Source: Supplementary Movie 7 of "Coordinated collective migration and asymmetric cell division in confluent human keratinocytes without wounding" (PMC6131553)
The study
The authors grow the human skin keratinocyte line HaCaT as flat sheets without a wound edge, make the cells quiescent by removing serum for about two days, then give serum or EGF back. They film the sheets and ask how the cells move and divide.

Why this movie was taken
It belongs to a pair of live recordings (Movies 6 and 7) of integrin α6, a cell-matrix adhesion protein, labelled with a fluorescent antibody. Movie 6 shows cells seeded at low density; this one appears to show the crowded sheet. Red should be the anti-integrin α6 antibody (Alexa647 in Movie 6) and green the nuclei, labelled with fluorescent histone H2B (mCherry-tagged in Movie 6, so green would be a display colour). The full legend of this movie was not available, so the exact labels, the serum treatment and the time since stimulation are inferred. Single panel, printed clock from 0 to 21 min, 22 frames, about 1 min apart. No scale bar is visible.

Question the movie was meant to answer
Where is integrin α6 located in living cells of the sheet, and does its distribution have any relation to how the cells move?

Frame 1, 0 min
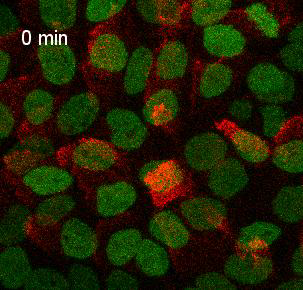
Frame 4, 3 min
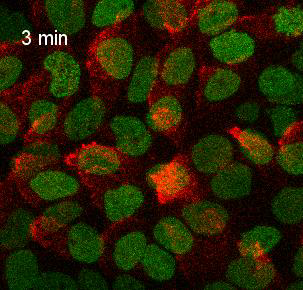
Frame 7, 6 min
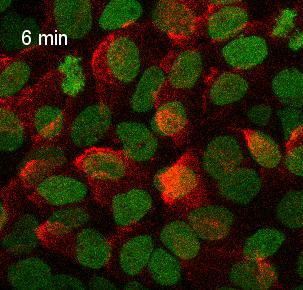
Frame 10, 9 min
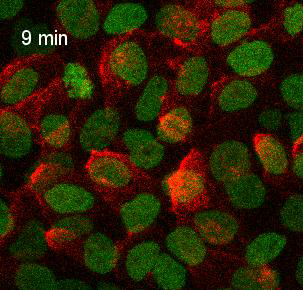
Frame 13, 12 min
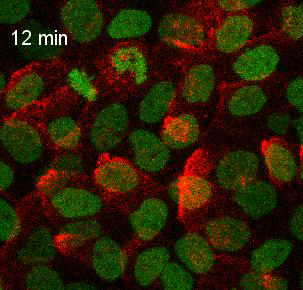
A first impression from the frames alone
Nuclear shape follows the length of the α6-rich rear, in opposite directions in two cells. Frames: the spindle-shaped cell starts with a long α6 tail and a narrow nucleus. As the tail shortens to a cap, the nucleus becomes a broad oval. The cell above the wedge does the reverse: its nucleus is nearly round while α6 lies over it, then looks more elongated from about 17 min as α6 draws out into a tail. Established: the nucleus is mechanically linked to the cytoskeleton and to adhesions. Inference: rear attachments may load the nucleus, so each cycle of holding and release would stretch and relax it. The notes follow nuclear position but not this shape change. Nuclear tilt or a change of focal level could mimic it.

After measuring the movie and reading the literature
Nuclear stretch does not track the integrin tail
In a sheet of moving skin cells, one nucleus became slightly rounder as its adhesive tail shortened, but a second did not become more elongated as its tail grew (it turned and became egg-shaped), and nuclear elongation rose with tail length in only 3 of 7 cells whose tails changed.

The tests this claim needs most, z-stacks and cutting or weakening the tail, cannot be run on a single-plane movie. The test that can be run went against it: among 7 cells whose rearward α6 tail changed by at least 5 px, nuclear aspect ratio rose with tail length in 3, median correlation zero.

The proposal was that nuclei in this migrating HaCaT sheet are stretched while the cell has a long α6 rear and relax as it shortens, in opposite senses in two cells. Both tails change as described: about 20 to 8 px in the spindle cell, near zero to 19 px in the other. The spindle nucleus broadens slightly, aspect ratio 1.60 to 1.48 by frame 13. About a sixth of that goes when a small red contribution is removed from displayed green, and 2 of 22 other nuclei change as much or more. After frame 13 the image border cuts the nucleus. In green alone it is an oval from the start.

The second nucleus does not become more elongated from 17 min: aspect ratio peaks at 1.34 at 7-9 min and is 1.24-1.30 at the end. It turns, and becomes egg-shaped with its narrow end towards the tail.

Some results favour the first reader. Measured along the tail direction, nuclear length relative to width rises with the tail in both named cells, and the rear end narrows in both. A synthetic stretch shows that aspect ratio alone would miss small stretch in the second cell. But axis ratio rises with tail in only 4 of 7 cells, strong tapering occurs in 2 of 7, both chosen by eye, and a nearly tail-less nucleus tapers as much. Both trends run one way; frame-to-frame changes barely correlate.

Movie 6 gives no fair test. The source paper uses α6 and β4 to mark the rear and measures nuclear position; no interphase shape analysis was found in the passages and figures seen. The nearest paper opened, a review, says nuclei follow nearby moving cell boundaries and do not relax when the surroundings are cut. That fits a local taper better than stretch and recoil.

My judgement: seen, one modest rounding and one turning, tapering nucleus. Not shown, a rule across this field. Untested, any pull on the nucleus.

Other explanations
1) The nucleus follows the local cell outline: the end near a narrowing rear narrows too (about 22%). For: taper in 2 of 2 named cells, general behaviour known (PMC8730821). Against: strong in only 2 of 7 cells; nucleus 91 tapers as much with almost no tail; spindle taper in f1-3 (0.85-0.95) weakens to 0.88-0.97 and 0.93-1.03 after 0.1 and 0.2 x red subtraction. No membrane marker, so untestable here.
2) α6-rich attachments load the nucleus and release relaxes it (first reader; about 6%). For: axis ratio rises with tail in both named cells. Against: AR does not in the second; 4 of 7 on axis ratio is chance level; no complete hold-release cycle seen (0 of 2). The needed tests (tail cutting, myosin or LINC disruption) cannot be run.
3) Tilt, turning or focus in a single z-plane (legend) as main cause (about 8%). For: both nuclei turn by about 19 degrees; Movie 6 lobes come and go. Against: spindle area +5% at constant length (field median +1% at f11-13) is not obviously defocus. Needs z-stacks; cannot be excluded.
4) Display crosstalk and edge truncation (about 4% as main cause): account for about a sixth of the spindle drop and for its false late rise to AR 2.5. Squeezing past the neighbour at lower left of the second cell is untested.

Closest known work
Nearest, PMC8730821 (opened, passages): review; nuclear outline follows nearby moving cell boundaries in fibroblasts and does not relax after the surroundings are cut. Same: nuclear shape changing with the local cell edge. Differs: no α6, no keratinocyte sheet; it argues against elastic stretch and relaxation. Left as new: only the α6-tail setting, in 2 cells, unproven.
PMC6627020 (opened, passages): HT1080 in 3D pores; nuclei deform then round with speed peaks; dependence on rear detachment is called untested. Same: rounding on release. Differs: confinement, no α6.
PMC6131553 (source, opened in passages): α6/β4 at the rear; no nuclear-shape link found.
PMC10881163 (abstract only): stable keratinocyte rear; abstract does not treat the nucleus.

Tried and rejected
First population test let the tail point in any direction: 13 nuclei, AR median rho +0.08, 8 positive; taper median +0.18. It picked the wrong direction for the second cell and reported its taper with the opposite sign, so it was replaced by a test limited to within 60 degrees of each cell's own rear (7 cells). Even there, neighbours' α6 may be counted: nucleus 93's 0.8 to 28.7 px tail lies near the limit angle. AR against tail at three red thresholds: spindle rho 0.74-0.83, other cell 0.01-0.19. Global display: mean red rises 32 to 44, mean green falls from about 33 to 32; a fixed red threshold could thus exaggerate early tail growth. No repeated or spliced frames noticed by eye. Movie 6: no usable test.

